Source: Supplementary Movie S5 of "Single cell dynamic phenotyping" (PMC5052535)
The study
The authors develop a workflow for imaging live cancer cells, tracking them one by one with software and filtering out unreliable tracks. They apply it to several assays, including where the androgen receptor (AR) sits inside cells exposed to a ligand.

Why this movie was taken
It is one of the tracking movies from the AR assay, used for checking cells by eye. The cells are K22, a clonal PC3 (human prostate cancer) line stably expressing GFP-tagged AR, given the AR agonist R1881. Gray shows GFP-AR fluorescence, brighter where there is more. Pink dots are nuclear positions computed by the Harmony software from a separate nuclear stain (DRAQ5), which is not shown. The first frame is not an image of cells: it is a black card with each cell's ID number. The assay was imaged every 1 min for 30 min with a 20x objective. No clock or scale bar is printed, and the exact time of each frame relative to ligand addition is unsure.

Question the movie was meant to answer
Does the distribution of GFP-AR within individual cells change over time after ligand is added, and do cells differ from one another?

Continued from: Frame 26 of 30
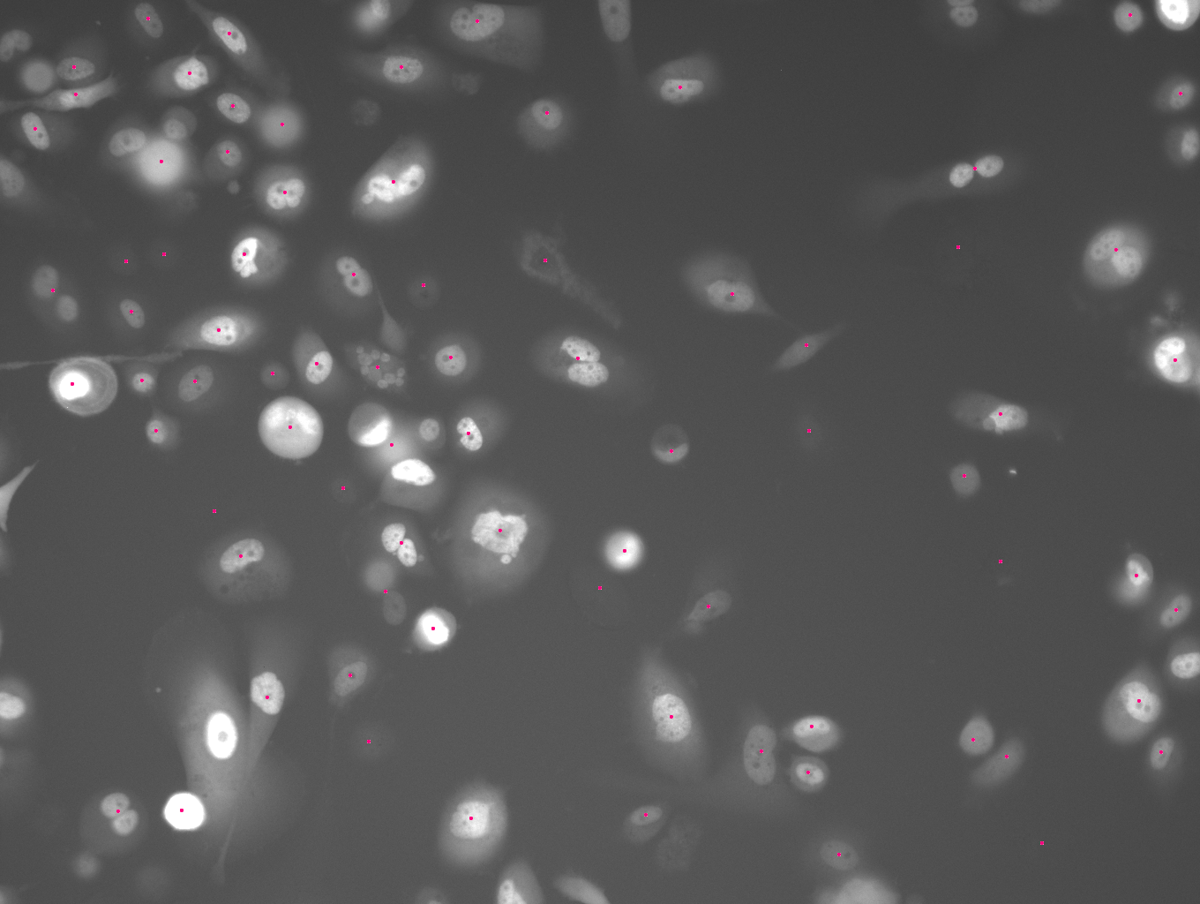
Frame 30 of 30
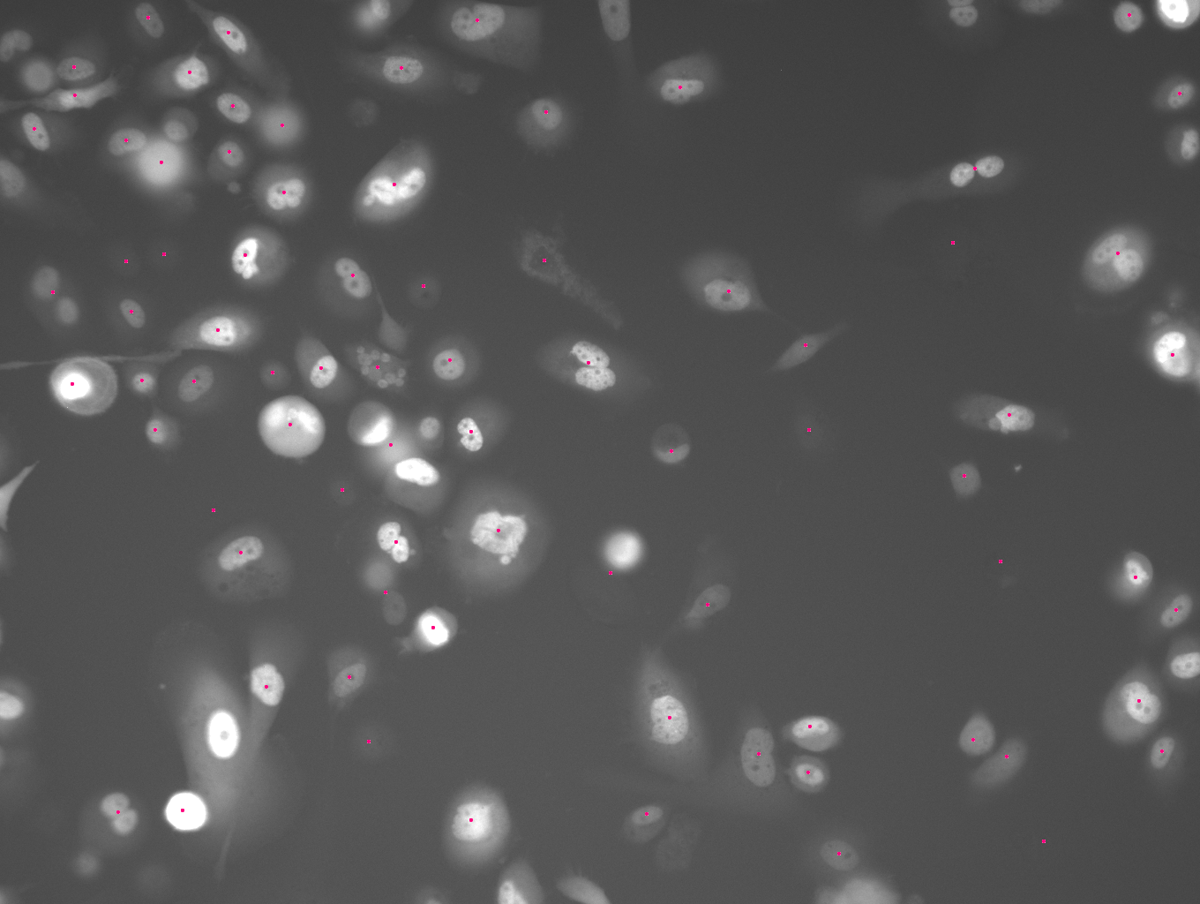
AR is still creeping into many nuclei at the last frame, so the movie ends with import slowed but not at a common steady state. The typical nuclear-to-cytoplasmic ratio rises by about 8 percent over these four minutes, and most measured nuclei still gain, including the multilobed nucleus and those of binucleate cells 18 and 35. A few, such as cells 4, 8 and 9, no longer change and may have import balanced by export and retention. GFP-AR remains in the cytoplasm and nucleoli stay dark. Across the series, many cells shift AR into the nucleus, but starting state, rate and final contrast differ between cells. The dim spread cell never gains a bright nucleus, which low functional receptor or poor health could explain as well as failed import.

The cytoskeleton stays active as import slows. The narrower elongated cell's nucleus keeps gliding along its cell, and the central binucleate cell's nuclei move together. The compact bright cell below the multilobed cell extends a small irregular protrusion while its nucleus stays bright, so shape can change without visible AR redistribution.

A round bright cell stays blurred, probably out of focus, and its tracking position ends up between it and a very dim neighbour, making those traces unreliable.

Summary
AR is a hormone-controlled transcription factor. In other work, agonist binding exposes its nuclear localization signal, importins carry it through nuclear pores, and chromatin binding helps retain it. Here GFP-AR moves from cytoplasm to nucleus in many K22 cells. Times assume 1 min per frame, counted from the first fluorescence image (frame 2), not from R1881 addition. At that point, cells 64 and 72 have dark nuclei, while 18 and 51 are already nuclear-rich. By about 4 min (frame 6), the dark nuclei of 64 and 16 have filled to near cytoplasmic brightness, while 72 and 21 need until about 8 min; cells 20 and 52 are already clearly nuclear. From about 8 to 12 min (frames 10–14), many nuclei outshine their cytoplasm, including those of 35, 66 and late starters 64 and 27, and nucleoli stay dark. The typical nuclear-to-cytoplasmic ratio rises nearly a fifth every four minutes up to frame 18, then about 13, 9 and 8 percent, so import slows without a common plateau. Total GFP in six isolated cells stays within about 10 percent, so the receptor is being redistributed rather than made or lost. Cytoplasmic receptor remains at the end.

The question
Yes to both parts: GFP-AR redistributes into nuclei over time, and cells differ in starting state, timing and final contrast. Frames 2, 6 and 14 show the main shift; frames 18, 22 and 30 show the rounded cell 81 gaining nuclear signal late. Cell 22 keeps a dark nucleus, and slender cell 34 gains only a modest nuclear excess. A published clonal PC3 GFP-AR line, given a different agonist, also took 20 to 30 min (PMC4776155). The movie answers the question clearly for change and variation, but only partly for rates and cause. Ligand timing is uncertain, there is no vehicle control here, signal from above and below mixes nucleus with cytoplasm, and saturation, rounding, focus loss and misplaced tracking dots make some cells unreliable.

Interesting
Nuclei sharing one cytoplasm often brighten together (cells 18, 35 and 51), while neighbouring cells differ. The match is not exact: one nucleus of 21 fills a few minutes ahead of the other, and the two of 24 end unequal. Shared cytoplasmic factors, such as ligand, chaperone or importin supply, may set the pace, with local thickness or focus adding differences. Confocal ratios within and between cells, with importin or Hsp90 perturbation, would test it.

Several spread cells retract during import: 21 loses its corner by frame 14, 72 by frame 18, and the tail of 27 thins later. Retraction is clear; whether it comes from R1881, handling, DRAQ5 or light is not. Vehicle, no-dye and low-light controls with an actin reporter would separate these, and volume imaging would show how far rounding biases AR ratios.

Cell 38 keeps a very bright body inside a ring-like boundary from frame 2 to 30. It could be a cell inside a cell, or a nucleus beside a large vacuole. My confidence in either is low; confocal stacks with membrane and lysosomal markers would decide.

